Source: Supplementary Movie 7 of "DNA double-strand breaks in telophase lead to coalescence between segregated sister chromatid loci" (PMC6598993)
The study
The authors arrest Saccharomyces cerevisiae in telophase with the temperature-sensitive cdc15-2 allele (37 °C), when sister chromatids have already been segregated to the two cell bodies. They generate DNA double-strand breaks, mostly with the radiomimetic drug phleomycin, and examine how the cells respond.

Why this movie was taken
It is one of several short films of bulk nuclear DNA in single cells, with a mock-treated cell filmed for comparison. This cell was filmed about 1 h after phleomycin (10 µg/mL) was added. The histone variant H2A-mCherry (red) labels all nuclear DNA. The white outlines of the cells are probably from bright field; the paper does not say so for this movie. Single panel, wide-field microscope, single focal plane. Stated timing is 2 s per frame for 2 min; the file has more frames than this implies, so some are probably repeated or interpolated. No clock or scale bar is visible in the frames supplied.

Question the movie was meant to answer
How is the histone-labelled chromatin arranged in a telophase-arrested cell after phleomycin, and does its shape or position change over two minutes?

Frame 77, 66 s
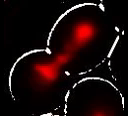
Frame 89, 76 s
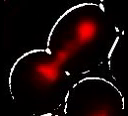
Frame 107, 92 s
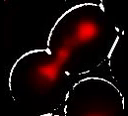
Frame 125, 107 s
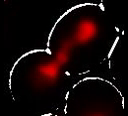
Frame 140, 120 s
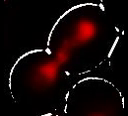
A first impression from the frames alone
The knob leaves and later returns to nearly the same resting place. Seen: the knob rests just on the larger body's side of the neck from about 58 to 72 s, moves deeper until about 86 to 89 s, returns by about 97 to 99 s to almost the same place, and stays there to the end. Much of the excursion is oblique to the bridge rather than purely along it. Inference: dwell, excursion and return suggest a preferred position, set perhaps by neck confinement, a spindle-midzone or envelope attachment, or an elastic tether. Free diffusion or steady transport would not be expected to give this path. One return could be chance.

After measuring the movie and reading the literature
A DNA lump strays once, then returns
In one filmed yeast cell with damaged DNA, a lump of chromosome material near the junction between the two cell bodies moved roughly 0.8 micrometres away and came back to almost the same spot once within about 25 seconds; what brought it back was not tested.

First the limits. This is one return of one bulge in one cell. What caused it could not be tested: no second bulgy-bridge film, no z-stack, and no neck, spindle or envelope marker. The simplest elastic model, a spring shaken by steady noise, came out against (scan p 0.0001-0.0028).

What is seen. After phleomycin in telophase arrest, a bulge pops from the lower chromatin mass at about 45-50 s. Of 141 frames only 59 are distinct exposures. In these the bulge keeps still at 58-72 s, moves up to 9.4 px further into the larger body by about 87 s, and is back by 95-97 s, with mean positions 1.6 px apart: an estimated 0.8 um out and 0.14 um mismatch (scale from Fig. 3e). Outlines do not drift; the bulge stays one connected object and keeps its contrast. Most of the trip is along the bridge, about 28 degrees oblique. The return is near rather than exact, about three SDs of within-dwell scatter, and the bulge then drifts on. It had also been deeper at 52-54 s, before the first dwell.

Is that more than wandering? Free walks with the same steps match it in 0.35-0.9% of runs and a box-confined walk in 0.6%, on a test that may choose its own windows. These numbers are after the fact. A spring with one hand-set push matches it in 93-99.8% of runs if it relaxes within 4-6 s, and poorly if slow; that validates the test, not the push, which was never observed. I infer a restoring force or tether of some kind at about 50%. Its seat is unknown: neck and mass frames fit alike, though the site lies beyond the neck line.

Elsewhere, 0 of 5 other movies repeat it. Movies 4-6 have no knob. Movie 8's locus lingers near the neck and then leaves; Movie 13's microtubule centre crosses the neck and goes back.

The paper prints this cell in Fig. 3e, where the 84 s displacement and 96 s return are visible but not described. Supplementary Fig. 5 shows still bulges and a thin bridge only. The Discussion describes push-pull motion of tagged loci, and recoil of separated loci is in print. What remains new is one measured near-return. Septin and spindle markers, 3D tracking and many cells would be needed for more.

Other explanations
(1) Chance near-return of non-specific, bounded, bursty motion: ~30%. For: one event, chosen after seeing it; dwell means differ by about three SDs; late drift; an earlier deeper position at 52-54 s; 2D projection. Against: free and box-walk nulls, p 0.0035-0.009. (2) Site fixed to the neck or envelope: ~8%. For: return holds in the outline frame (1.6 px). Against: site is ~5-6 px beyond the neck line, and return is as good in the lower-mass (1.5), upper-mass (1.2) and mid-mass (0.6) frames for dwell 2 (1.9, 1.0, 1.3 for the whole late stretch), so no frame is favoured. Untested: no septin or envelope label. (3) Microtubule pull and release, with no tether needed: ~8%. For: Movie 13 (a check and its legend). Against: no microtubule label here; knob steps do not follow the lower mass (correlation -0.0, 0.18) and for the upper mass are 0.03 and -0.38. (4) Focus, tilt, drift, repeated frames or identity swap: ~4%. Against: still outlines, retained contrast, continuity. A slow axial movement cannot be excluded in one plane; the knob does broaden and dim on return.

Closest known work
Nearest: PMC6598993 (source, opened). Same: this very cell in Fig. 3e, and push-pull oscillation of tagged loci after breaks in telophase. Left as new: only the measurement that this bulge's position returned once to within ~1.6 px of its earlier place. Others: PMC7210879 (opened, passages): in MEN-deficient yeast, separated subtelomere spots recoil toward each other, read as persistent linkage; no dwell-excursion-return. PMC12090705 (opened, passages): spindle-independent recoil of the cXII right telomere from near the neck to the main mass; one-way. PMC8872016 (opened, passages): review of confined and spring-like chromatin motion and mobility after breaks; loci, not a bridge bulge. PMC12604858 (opened, passages): telophase breaks and cohesin; no bulge kinetics found. PMC10435969, PMC7405647 (abstracts only): elastic tethers between separating anaphase chromosomes in crane-fly.

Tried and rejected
Rejected as the cause: outline drift, repeated frames, saturation, focus loss, identity swap. Went against my reading: stationary spring disfavoured (p 0.0001-0.0028); dwell means differ by about three SDs and late drift continues; deeper position before dwell 1; neck and mass frames not separable; slow springs (8 exposures) with a push explain it poorly; ordered-step null weakens p to 0.008-0.009. Fixed-window joint probabilities were smaller (5e-5 to 0.006), but the windows were chosen after seeing the track, so I rely on the scan test. Kymographs of Movies 4-6 show no comparable knob, while the same kymograph shows it plainly in Movie 7.

